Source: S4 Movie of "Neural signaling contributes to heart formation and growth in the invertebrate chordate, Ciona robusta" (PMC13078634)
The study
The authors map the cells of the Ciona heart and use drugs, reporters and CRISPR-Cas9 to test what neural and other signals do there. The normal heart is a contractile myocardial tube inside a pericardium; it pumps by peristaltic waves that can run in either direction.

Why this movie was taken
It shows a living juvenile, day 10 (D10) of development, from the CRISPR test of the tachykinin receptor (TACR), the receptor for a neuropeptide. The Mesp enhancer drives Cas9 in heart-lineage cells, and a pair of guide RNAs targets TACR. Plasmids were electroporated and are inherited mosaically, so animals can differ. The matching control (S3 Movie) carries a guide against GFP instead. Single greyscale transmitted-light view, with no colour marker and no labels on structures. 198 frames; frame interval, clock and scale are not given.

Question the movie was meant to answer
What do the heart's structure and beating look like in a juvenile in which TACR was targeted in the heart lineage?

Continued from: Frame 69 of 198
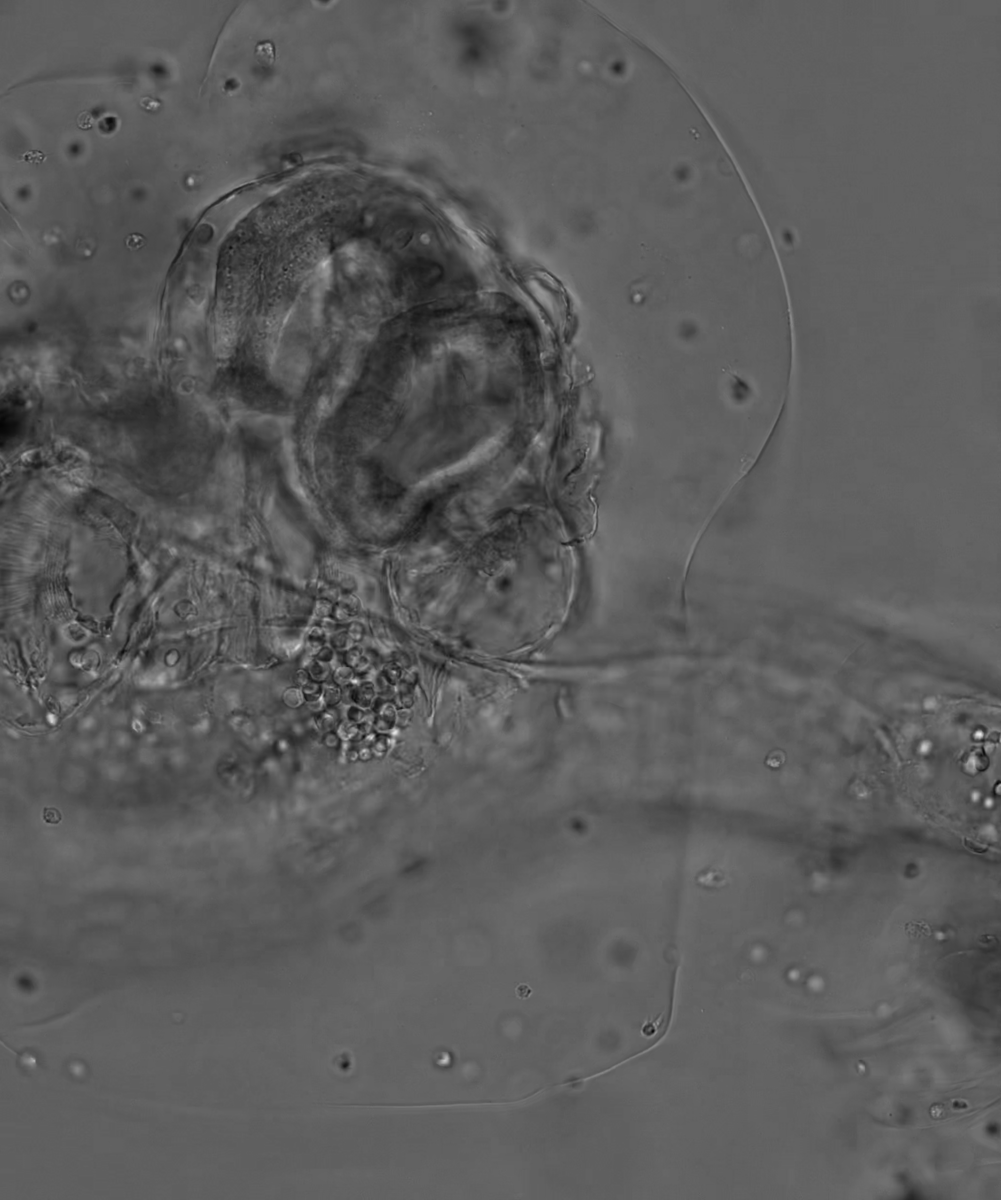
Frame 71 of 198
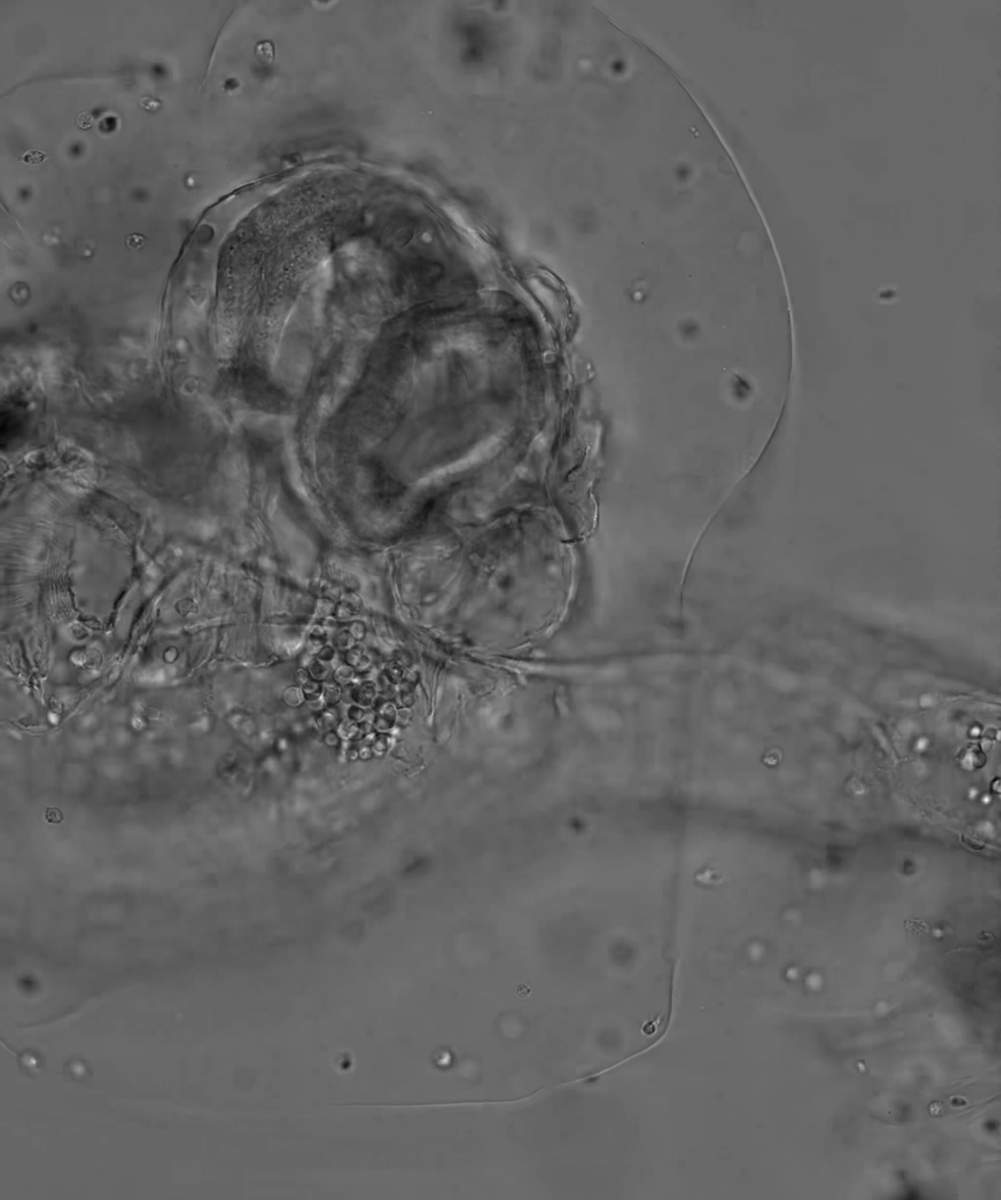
The heart muscle refolds again, and this time the body barely moves with it, so myocardial contraction or relaxation is a better explanation than squeezing from outside. The strands that spread across the gut side of the presumed pericardium give way to a curved fold enclosing a clearer, rounded pocket on the side nearer the packed blood cells. The sac outline hardly changes, and the dark body in the cavity stays nearly in place. The fold is probably a bulging or tightening part of the myocardial wall, although a small focus change could sharpen its edge.

The body-wall shortening has not grown into a full squeeze: stalk cells creep only slightly further toward the body, and the gut moves slightly toward the stalk. This favours a weak twitch so far.

No constriction travels along a tube, and the packed cells keep their neighbours. The TACR-targeted heart therefore appears motile, but the frames still do not show that it drives flow.

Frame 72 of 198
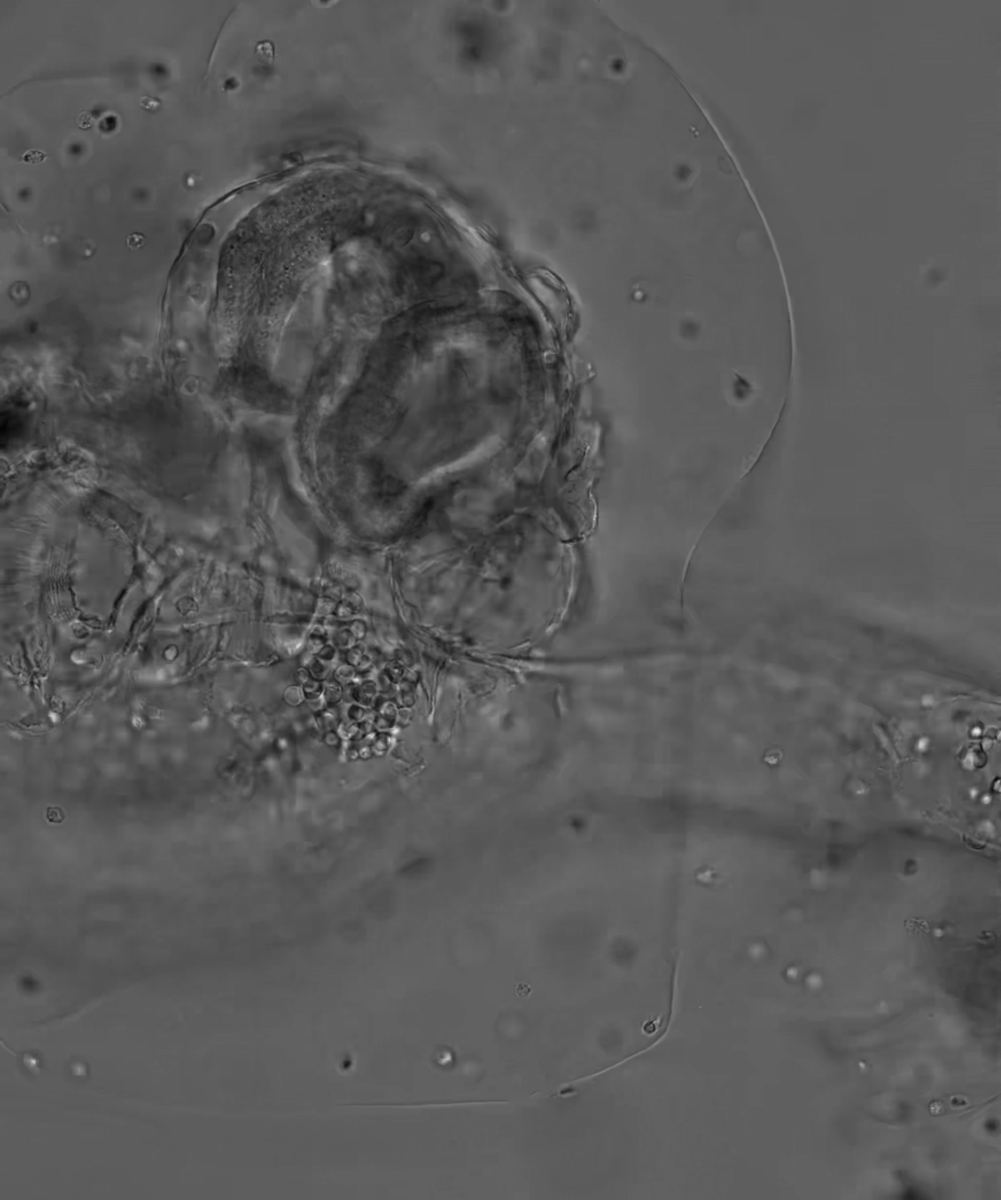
The heart muscle carries its contraction further in this frame step. The curved fold and the clear pocket it enclosed, on the side nearer the packed blood cells, are gone, but the spread fan has not come back. Instead the tissue is drawn into a few short, faint lines near the gut, and the central clump has lost its compact outline. This is the bunched, disordered shape seen at the height of the earlier contractions, so the fold of the last frame was probably a step on the way into this contraction and not its end point.

The gut, stalk cells and sac outline stay almost still, so this refolding probably comes from the myocardium itself. Some loss of detail could be tissue leaving focus.

The tissue passes through different shapes in adjacent frames, so the contraction is fast relative to the sampling. In the control movie, however, a tube wall can be followed across the sac over several frames, so a similarly large wave should have been visible here. The dark body stays in place, and the body-wall twitch has not progressed.

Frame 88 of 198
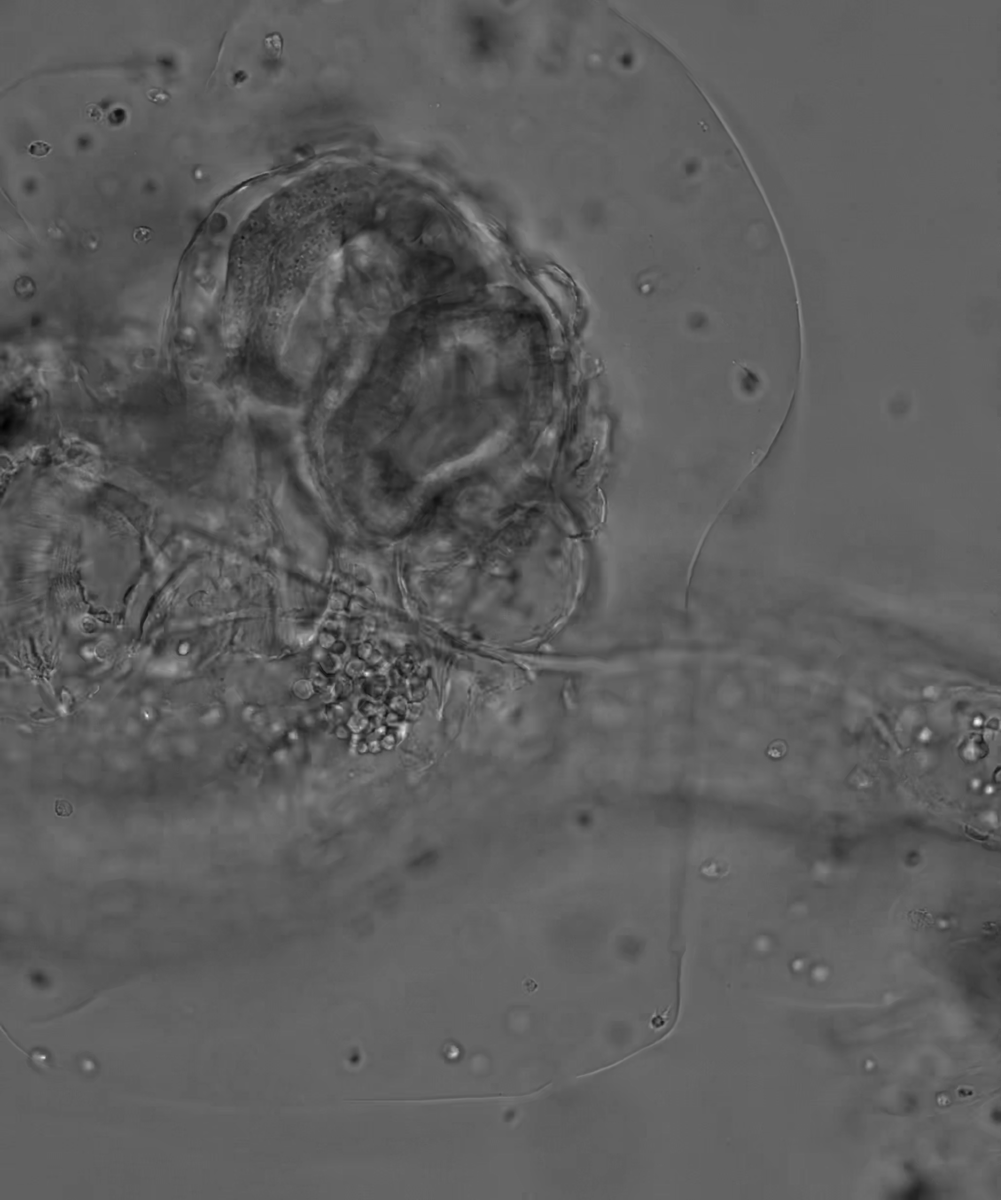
The heart muscle relaxes and then contracts twice more. The strands spread into a crisp fan within two frames of the last contraction and stay that way for about eight frames. The tissue then bunches and reopens within about three frames, and a few frames later it bunches again, ending in a contracted or disordered shape. In the first of these contractions the pharynx-side wall of the presumed pericardium moves inward and the clump moves toward that wall, while the opposite wall and the gut stay still. Strands that shorten between clump and wall would do this.

The clump keeps forming in the same place, so the myocardium is probably anchored there. In a normal Ciona heart, the myocardium is an infolding of the pericardium joined to it along one side, so an anchored edge need not be a defect.

Near the end the body wall twitches weakly twice: stalk cells move toward the body and the pharynx and gut toward the stalk, the second time together with the last heart contraction. Pressure from outside may add to that refolding. No travelling constriction is visible, so contraction is supported but effective pumping is not.

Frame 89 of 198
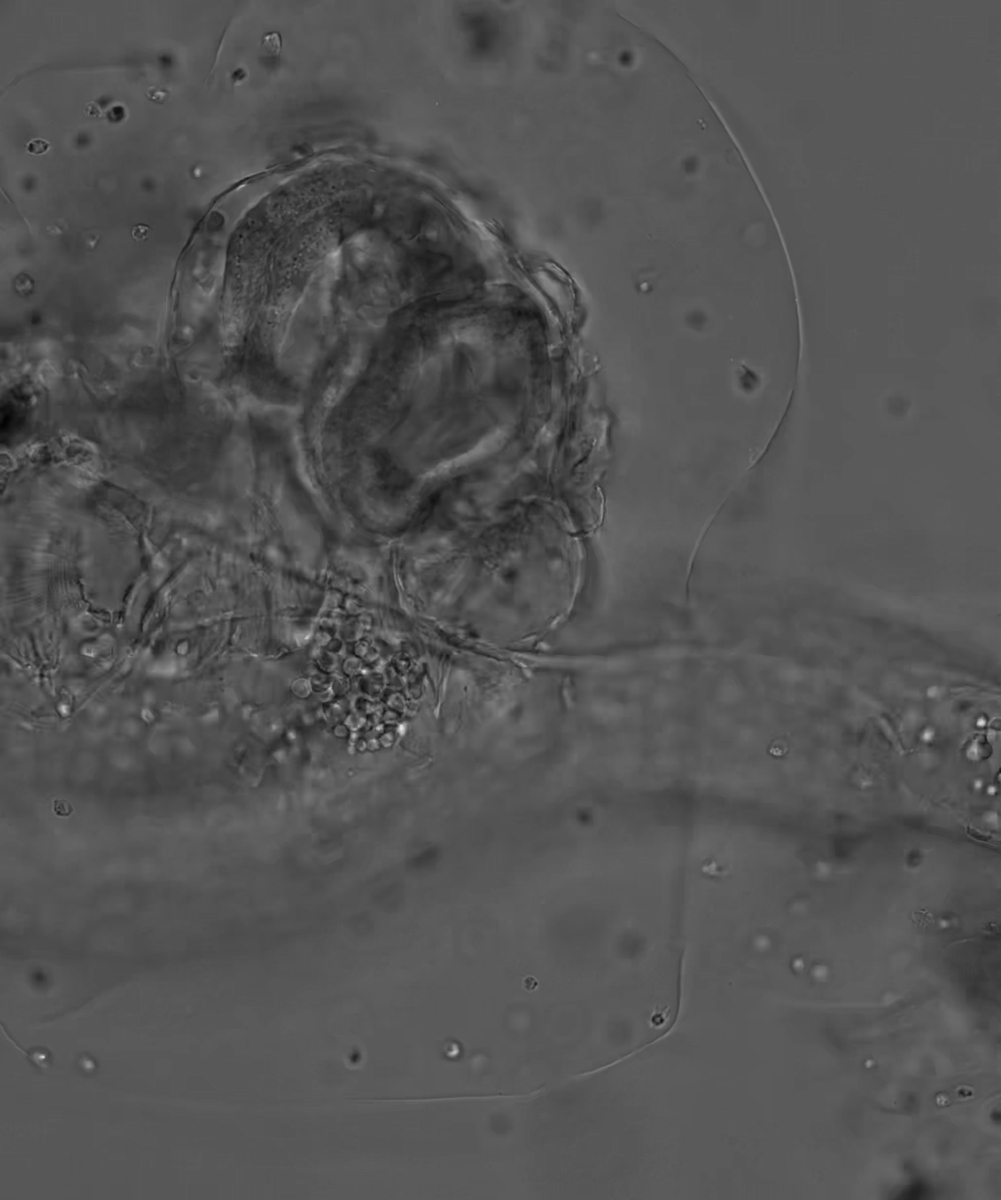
The juvenile's body starts to relax from its weak twitch, and the heart muscle probably begins to relax with it. The gut eases away from the stalk while cells inside the stalk edge the other way, the reverse of the last convergence. Slackening body-wall muscle with elastic recoil could explain this.

The presumed pericardium becomes a little wider, because its pharynx-side wall moves outward more than its stalk-side wall. Release of outside pressure would do this, and so would slackening of the strands that pull on that wall. Inside, the tissue has left its most disordered shape but has not regained a crisp fan; it forms a diffuse patch on the gut side. That fits an early stage of myocardial relaxation, although a slight focus change would look similar.

The dark body stays near its place in the cavity. Flow driven by this TACR-targeted heart is still not visible.

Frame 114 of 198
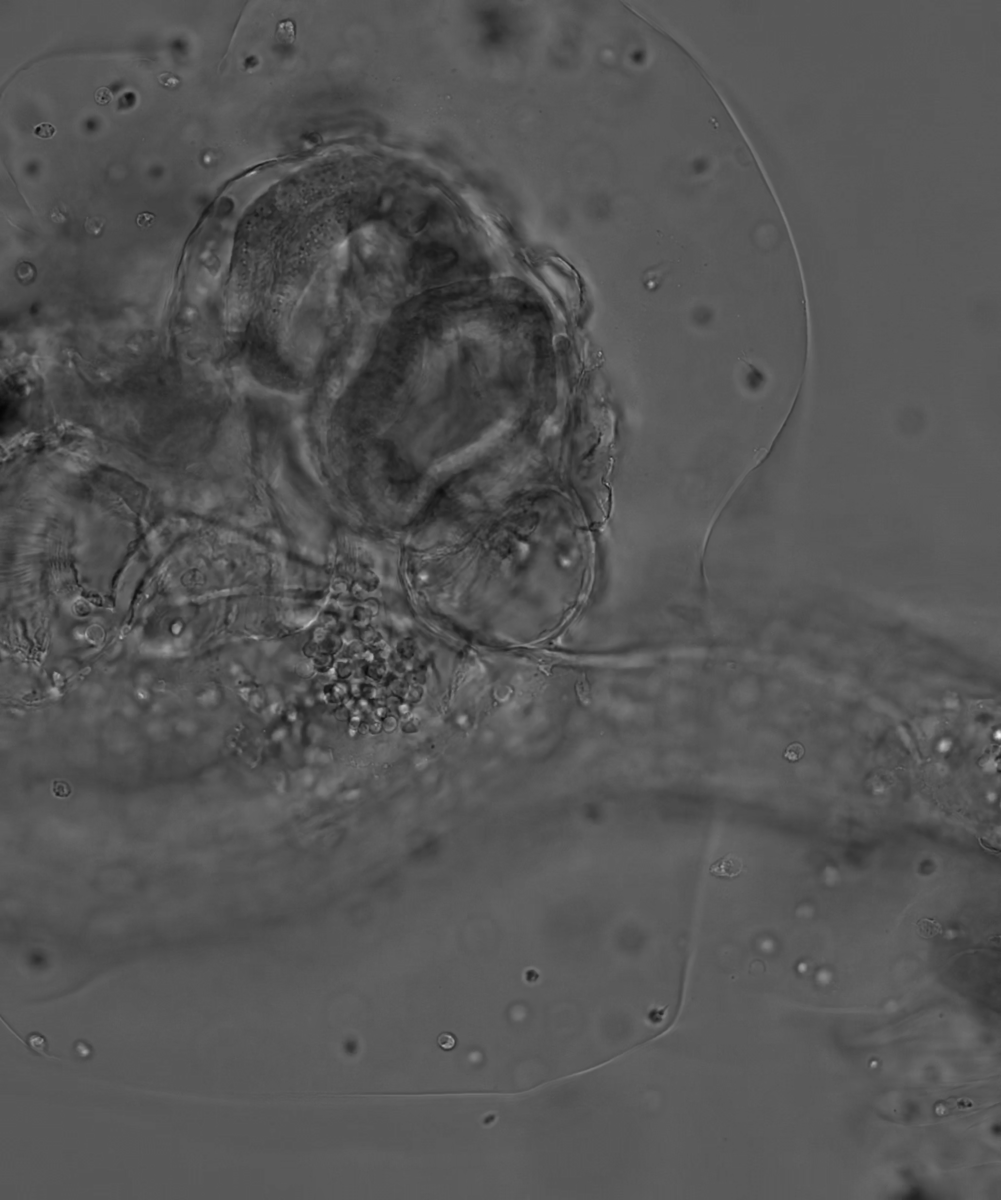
The heart muscle contracts three times in this interval and is relaxed again in the current frame. After the body settles, the strands bunch and reopen three times, about seven to ten frames apart, each contraction lasting about two frames. Between them, and now, a crisp fan runs from a compact, dark-edged clump on the gut side to the rounded pharynx-side wall of the presumed pericardium. The compact, dark-edged clump therefore belongs to the relaxed state. The focal plane also shifts slowly, which sharpens the clump and changes the look of the packed blood cells.

Small rounded bodies now stand out beside the clump and near the sac walls, some of them faintly visible before. They could be blood cells or cells shed into the pericardial cavity; in older Ciona the pericardial body collects degenerating heart-muscle cells and blood cells (PMC8166686). The dark body in the cavity is still beside the clump, close to its first position. If these bodies lie in the pericardial cavity, their stillness says little about flow inside a myocardial lumen.

The twitch is released early on, and then tunic, gut and stalk drift together. No travelling constriction is visible, so effective pumping remains unproven.

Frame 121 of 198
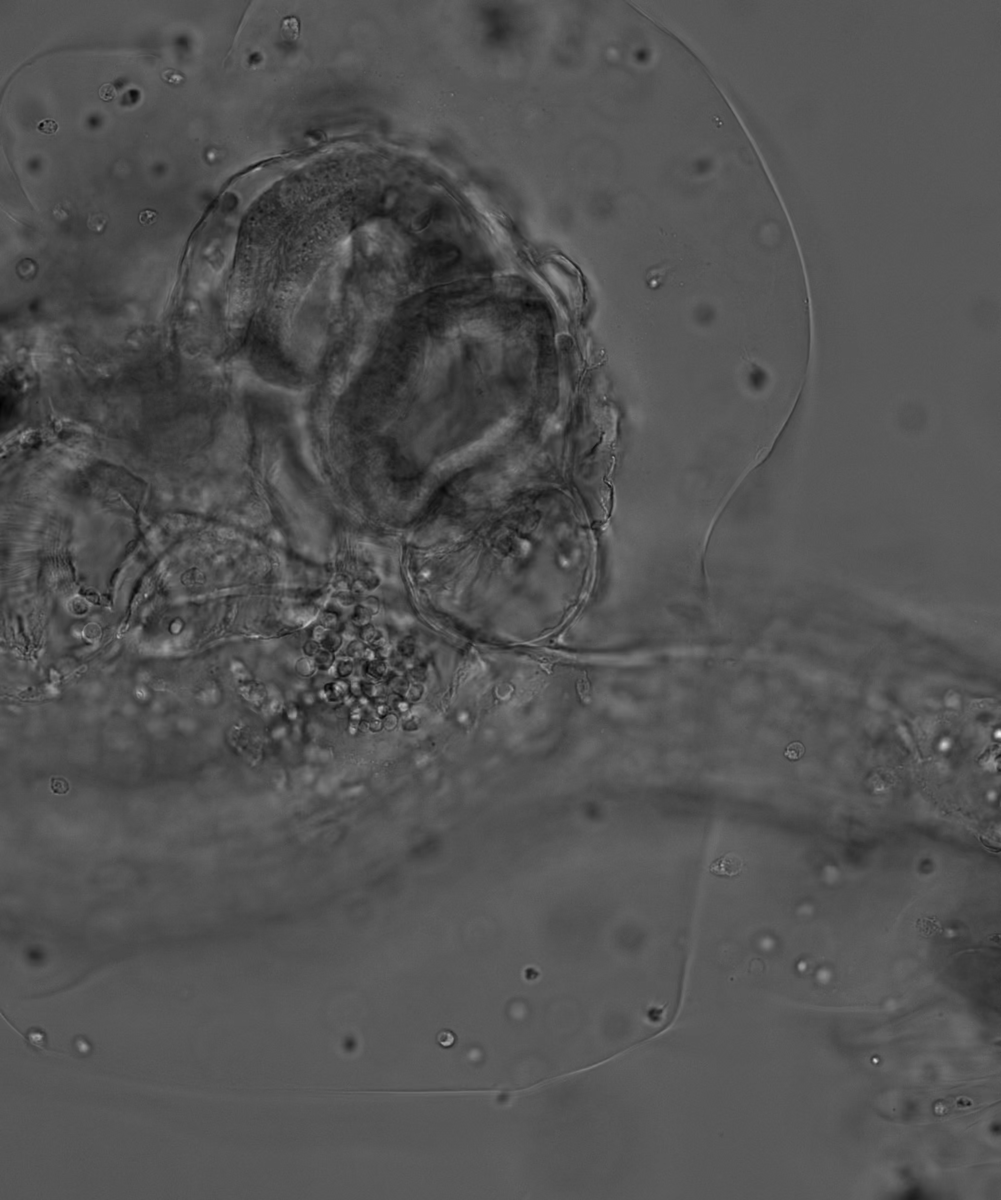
The heart muscle goes through one brief contraction-relaxation cycle and returns to the shape it started from. The fan of strands from the gut-side clump to the wall of the presumed pericardium holds at first. Midway it draws in: the clump loses its compact outline and shifts toward the pharynx-side wall, and that wall edges inward to meet it. The fan is back within two frames and then stays much the same. The gut loops and the opposite sac wall hardly move, so outside squeezing is unlikely. Clump and wall approaching each other is what shortening strands anchored at both ends would produce.

The return to almost the same arrangement supports the spread fan as the resting state and the bunched shape as the contracted one.

The rounded bodies beside the clump end close to their starting positions. This TACR-targeted myocardium therefore appears to twitch locally, still without visible net flow or a travelling constriction. The body only drifts slightly, with no new squeeze.

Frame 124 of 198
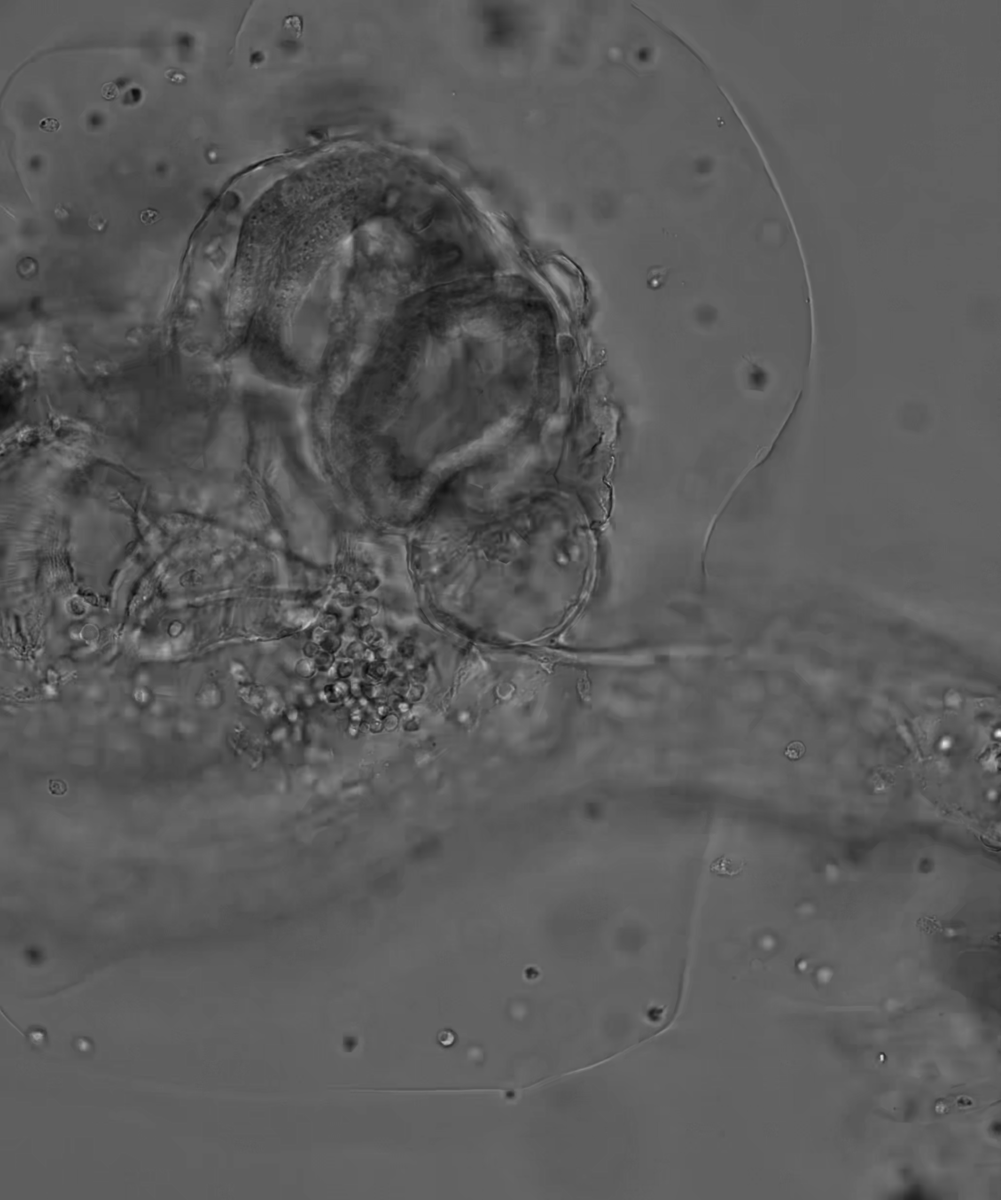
The heart muscle contracts again and seems to tug the wall of its own sac. The fan of strands is intact at first, starts to lose its spread in the next frame, and is largely gone by the end, leaving a looser, bunched mass. As it goes, the pharynx-side wall of the presumed pericardium moves slightly inward and the clump shifts toward that wall, while the opposite wall, the gut loops and the neighbouring packed cells stay in place.

Clump and wall drawing together is what shortening strands anchored at both ends would produce, so it supports the fan as the relaxed state and the bunched mass as the contracted one. A slight focus change could also fade the strands, but it would not move one wall of the sac and leave the other still.

No constriction travels along a tube. The TACR-targeted myocardium thus appears to generate force, without visible pumping.

